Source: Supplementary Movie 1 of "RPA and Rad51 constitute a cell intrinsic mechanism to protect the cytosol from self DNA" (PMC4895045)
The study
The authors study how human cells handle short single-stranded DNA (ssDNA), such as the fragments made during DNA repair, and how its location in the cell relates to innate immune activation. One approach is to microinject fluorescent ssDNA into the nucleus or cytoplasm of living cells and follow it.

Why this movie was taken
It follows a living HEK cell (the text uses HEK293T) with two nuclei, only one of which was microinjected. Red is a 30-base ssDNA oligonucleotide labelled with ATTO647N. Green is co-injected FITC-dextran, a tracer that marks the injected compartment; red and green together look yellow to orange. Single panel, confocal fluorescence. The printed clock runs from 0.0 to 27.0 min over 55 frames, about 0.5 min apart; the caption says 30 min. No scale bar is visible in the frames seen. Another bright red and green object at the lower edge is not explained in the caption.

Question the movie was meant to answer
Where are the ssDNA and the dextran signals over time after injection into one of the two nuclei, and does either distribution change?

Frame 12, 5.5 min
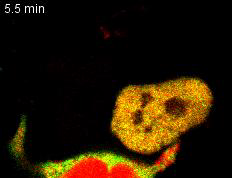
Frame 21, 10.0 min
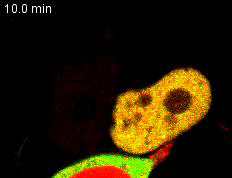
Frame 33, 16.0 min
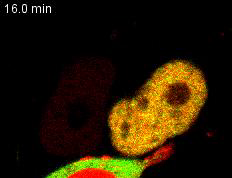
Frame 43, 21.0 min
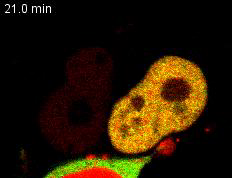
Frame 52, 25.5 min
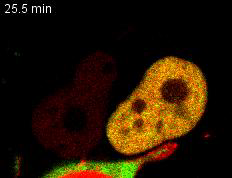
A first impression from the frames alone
Second nucleus slowly fills with ssDNA but not dextran, then stops far below the injected nucleus. Seen: the site is blank at 3.5 min although the injected nucleus is in sharp focus. A trace appears by about 5.5 min, it rises almost linearly to about 17 min and more slowly to about 21 min, then stays level. The cytoplasm between the nuclei stays dark and no dextran appears. Known: a roughly 10 kDa molecule can cross pores, while a large dextran cannot. Inference: a small mobile ssDNA fraction leaves one nucleus and is captured by the other. The plateau is unexpected while the donor is still rich. Possible causes are a limited exchangeable fraction, uptake balanced by loss, cytosolic degradation, or bleaching hiding further gain. The apparent lag may be only a display threshold.

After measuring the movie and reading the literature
Second nucleus fills slowly; no stop at 21 minutes
In the one cell filmed, short DNA injected into one nucleus slowly appears in the other without the large dextran tracer, as the authors reported, and tracking the moving nucleus shows slowing but not the claimed stop at 21 minutes.

The limits come first. This is one recipient nucleus in one cell and one movie. The tests that would establish mechanism (raw stacks, bleaching one nucleus, removing RPA or Rad51, a degradation-resistant oligonucleotide) cannot be run on these processed frames.

What is seen is clear. A nucleus that was not injected slowly turns red while the green dextran stays almost absent. Tracked and with nucleoli excluded, its red rises from 7 to 39.5 display units between 6 and 27 min; green stays at or below 1.6. It has its own outline and a darker nucleolus. The injected nucleus fades meanwhile, so neither a display change nor simple leaked light explains the rise. A small scatter contribution remains possible: late in the movie the recipient is about 11% dimmer on its far side, and its nucleolus brightens somewhat.

The first reader's surprise, a stop at about 21 min, is not supported. Filling slows from about 2.0 to 1.1 units per minute. All 24 variants of the tracked measurement still rise after 20.5 min, and also when the bright last three frames are left out; simulated flat plateaus never reach the measured slope. Evidence on the other side is limited but real. A fixed patch is flat after 22 min, because the moving nucleolus enters it, and the short interval from 23 to 25.5 min alone cannot be told from flat. A late levelling therefore remains possible. The shape is also undecided: a sharp bend beats a smooth curve only after I drop poor frames. The apparent lag is confounded by clipping and a focal change at 6 min.

The likely cause, untested here, is the authors': ssDNA escapes, crosses shared cytoplasm and is held by the second nucleus, while 150 kDa dextran cannot pass. One observation fits poorly: the donor's red-to-green ratio rises instead of falling, though clipping and unequal bleaching prevent a mass balance. Whether intact DNA or a fragment moves, and whether both nuclei truly share cytoplasm, rests on the authors' identification and a filtered brightfield strip.

The paper states this result in Results and Discussion and shows this cell in Figure 1c. Its HeLa knockdown panel supports retention by RPA and Rad51 in other cells. Another injected oligonucleotide type is known to enter and stay in nuclei (PMC6344898). Only a rough time course is added, so the score is low.

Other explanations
1. A true stop at 21 min, needing an exhausted pool, degradation balance or filled binding sites: contradicted by all 24 tracked measurements; about 5%. As contributors to slowing, or to a pause after 23 min: not excluded.
2. Bleed-through, scatter or out-of-focus donor light: donor fades while recipient rises, green nearly absent, nucleolus dark. An 11% late gradient and nucleolar brightening fit a minor contribution; under 5% as main cause.
3. Focus or nuclear movement: affects frames 5-8, 12-13, 39-40 and onset. The thresholded mask grows about 40% (4,724 to 6,555 px), partly because brighter pixels pass the threshold, so integrated red is not independent evidence. About 7% as main cause.
4. Two touching cells, or supply from the bright lower neighbour: the filtered brightfield of Fig. 1c has one outer outline, but a partial line between nuclei at 5 min. About 10%; not excluded.
5. Free dye or a labelled fragment instead of intact 30-mer: about 20%, same route; imaging cannot tell.

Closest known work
Nearest, opened: PMC4895045 (source), same cell and same interpretation. Left as new: only a single-cell, display-based time course.
PMC6344898 (opened, passages): microinjected LNA oligonucleotides move from cytosol to nucleus within minutes, stay bound, energy independent; different chemistry, and no nucleus-to-nucleus test in the passages read.
PMC7933600 (opened by keyword, no match). PMC102511 and PMC309908 (could not be opened): leads only, titles from a reference list. PMC6393242 (abstract only): microinjected tRNA translocation kinetics.

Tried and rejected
Fixed patch: apparent plateau after 22 min, rejected because the nucleolus drifts in. First automatic masks: failed in frames 31 and 43, replaced. Donor-based bleach correction and mass balance: unreliable because donor red is clipped. Lower cell's cytoplasm as crosstalk control: contains ssDNA. My earlier wording that the signal "keeps filling" to the end and that a bend clearly wins: narrowed after a check. Searches found no closer open paper.

